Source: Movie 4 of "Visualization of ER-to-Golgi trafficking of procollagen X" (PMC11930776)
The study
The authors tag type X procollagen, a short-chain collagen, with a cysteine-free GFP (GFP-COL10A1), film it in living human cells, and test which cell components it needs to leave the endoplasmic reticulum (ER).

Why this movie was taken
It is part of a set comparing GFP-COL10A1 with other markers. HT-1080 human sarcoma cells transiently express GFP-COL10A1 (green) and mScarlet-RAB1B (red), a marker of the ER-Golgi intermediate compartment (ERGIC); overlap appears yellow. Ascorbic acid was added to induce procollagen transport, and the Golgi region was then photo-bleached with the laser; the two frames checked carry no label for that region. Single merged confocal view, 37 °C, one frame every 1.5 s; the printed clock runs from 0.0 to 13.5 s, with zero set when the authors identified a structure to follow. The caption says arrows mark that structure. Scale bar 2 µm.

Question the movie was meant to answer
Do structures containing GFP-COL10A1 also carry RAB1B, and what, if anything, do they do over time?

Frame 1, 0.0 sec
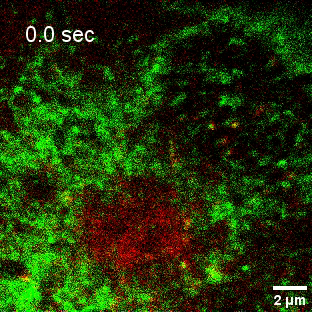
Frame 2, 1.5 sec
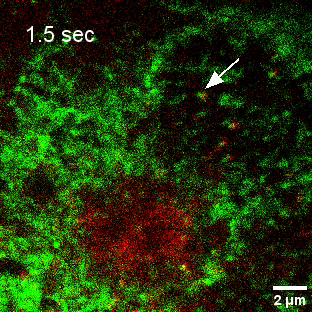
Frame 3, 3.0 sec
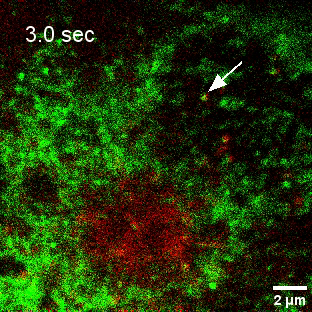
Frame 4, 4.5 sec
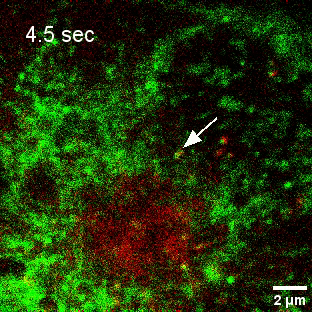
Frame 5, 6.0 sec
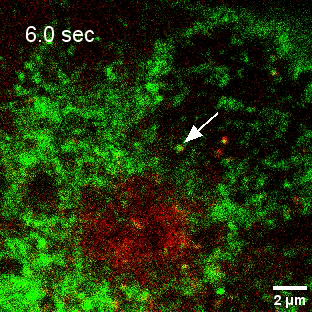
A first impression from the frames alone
Successive ERGIC elements seem to use the same stopping places on one inward line. Seen: between 1.5 and 3.0 s a double-labelled spot leaves one place and a spot occupies a place about 0.9 µm closer to the Golgi. That spot stays nearly fixed until 12.0 s, then by 13.5 s lies about 0.8-0.9 µm farther along almost the same direction. This new place is within a few tenths of a micrometre of where the RAB1B-rich partner rested at about 6.0-7.5 s before it left. Inference: carriers may queue along one microtubule or ER-associated track with fixed pause sites, the trailing one advancing after the leading one clears. The first step's identity is ambiguous because another spot was nearby, and two steps may coincide by chance.

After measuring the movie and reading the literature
Two carriers share one line; stops remain unproven
In one cell (one pair of spots), a collagen-carrying spot jumped twice toward the Golgi, each time landing within about 0.15 µm of where another spot had been, along one nearly straight line; but the second stop lasts a single frame and coincides with the arrival of a bright collagen blob, so fixed stopping places are not shown.

What cannot be tested comes first. The movie has no microtubule, ER or exit-site label, one pair of spots and 1.5 s between frames. The one test of whether vacated places are refilled came out against the idea: 1 of 8 places in this movie (p 0.24), none in movies 5, 6 or 1, and an apparent excess in movie 3 that was threshold flicker at three of four sites.

The positions the reader saw are real. The double-labelled spot jumps 1.00 µm between 1.5 and 3.0 s, stays near one place until 12.0 s apart from a 0.2 µm excursion at 7.5 s, then jumps 0.93 µm. It ends 0.10 µm from where its RAB1B-rich neighbour rested at 4.5-7.5 s, a place empty in the three frames between. The middle place was also occupied beforehand, at 0-1.5 s, 0.15 µm away. So 2 of 2 jumps land where a spot had been. The neighbour's resting place and its positions at 10.5-13.5 s fall within about 0.15 µm of the line set by the first jump; random inward directions do this in 1-2% of trials, though the test was chosen afterwards. Its candidate at 9.0 s is off the line. A shared path is the likeliest reading; what it is made of is inference.

Fixed stops and queuing do not follow. On a shared line, two such matches arise by chance about one time in nine. The trailing spot is at the last place for one frame, so no pause is measured there. It arrived 3-6 s after that place emptied, so release by the leader is not indicated. The first handover may instead be a merging with the resident and release of a RAB1B-rich piece; a stretched red chain at 1.5 s fits that, and brightness fits both.

The last landing has another possible cause. At 12.0 s a bright green blob lacking RAB1B lies just inward. At 13.5 s its peak is gone and the arriving spot's green has risen from 4662 to 12821, against 14259 for both together, with unchanged red. These are the two strongest of 471 green peaks. One encounter is likely; fusion is untested, and some pixels saturate.

The source paper follows another vesicle and counts colocalisation; nothing on these spots or on stopping places was found. PMC10645962 already reports shared highways, pauses, trains and jams for other cargos. Only the cargo and one possible reuse of positions are left as new. The blob encounter is the better lead for imaging at 5-10 Hz.

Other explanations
The shared-path reading and 1, 2, 4 and 5 share probability 1; 3 concerns only the last step and is separate.
1. True preferred stopping sites used in turn. For: matches of 0.10 and 0.15 µm (2 of 2 jumps) and return to S2 after the frame-6 excursion. Against: one-frame stay at S3, p 0.24 in the refill test, no second pair. 0.18.
2. Relay by merging and splitting: the S2 spot is the original resident, A merges into it, and a RAB1B-rich piece leaves inward. For: red chain stretched from S2 in frame 2, S2 brightness rise 49 to 83-103, later red/green ratio near that of the frame-1 resident. Against: simple replacement gives the brightness too. Not separable at 1.5 s. 0.24.
3. Last landing set by meeting the green blob rather than by a site (1 event). For: conserved green, unchanged red, vanished blob peak. Against: one frame, blob moves in busy ER, saturation, overlap without fusion possible. 0.6 that the encounter is real.
4. Artefact: drift under 1.3 px, no repeated frames, constant red-green offset of about 2 px also on a stationary spot. 0.04.
5. Queue with release when the leader clears: S3 was empty in three frames (7-9) before A came, a delay of 3-6 s, so no tight coupling. 0.04.

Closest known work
Nearest, opened in passages: PMC10645962, label-free tracking in live COS-7 cells. Same: cargos on shared highways, pausing, jams at intersections (microtubule crossings), pairs and trains on one path, a head-on collision. Differs: cargo type unidentified, many trajectories, 50 Hz. What is left as new here is only the cargo (RAB1B and procollagen X) and one possible reuse of positions.
PMC7390636, opened in passages: exit sites slide with ER along microtubules at about 0.5 µm/s; Rab1-dependent carriers; no successive use of stops in the passages read.
PMC10511052, opened in passages: procollagen IV, same laboratory; cites ERGIC as moving on microtubules or stationary.
PMC4976911, opened: Rab1b puncta; searched passages gave nothing on stops.
PMC6182704, PMC7873188: openings only.
Procollagen III study (Hirata 2022): not returned by the search, not read.

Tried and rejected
Unmasked refill test gave dozens of hits from Golgi flicker, replaced by a masked, stricter one. Its movie-3 excess was checked and rejected for 3 of 4 sites as threshold flicker, unclear for the fourth. Drift, repeated frames and channel offset rejected. Rigid co-movement of the pair rejected: it could fit frame 3, but each later step is made alone. In movies 5, 6 and 3 no comparable pair was picked out by eye; movie 1 only processed.

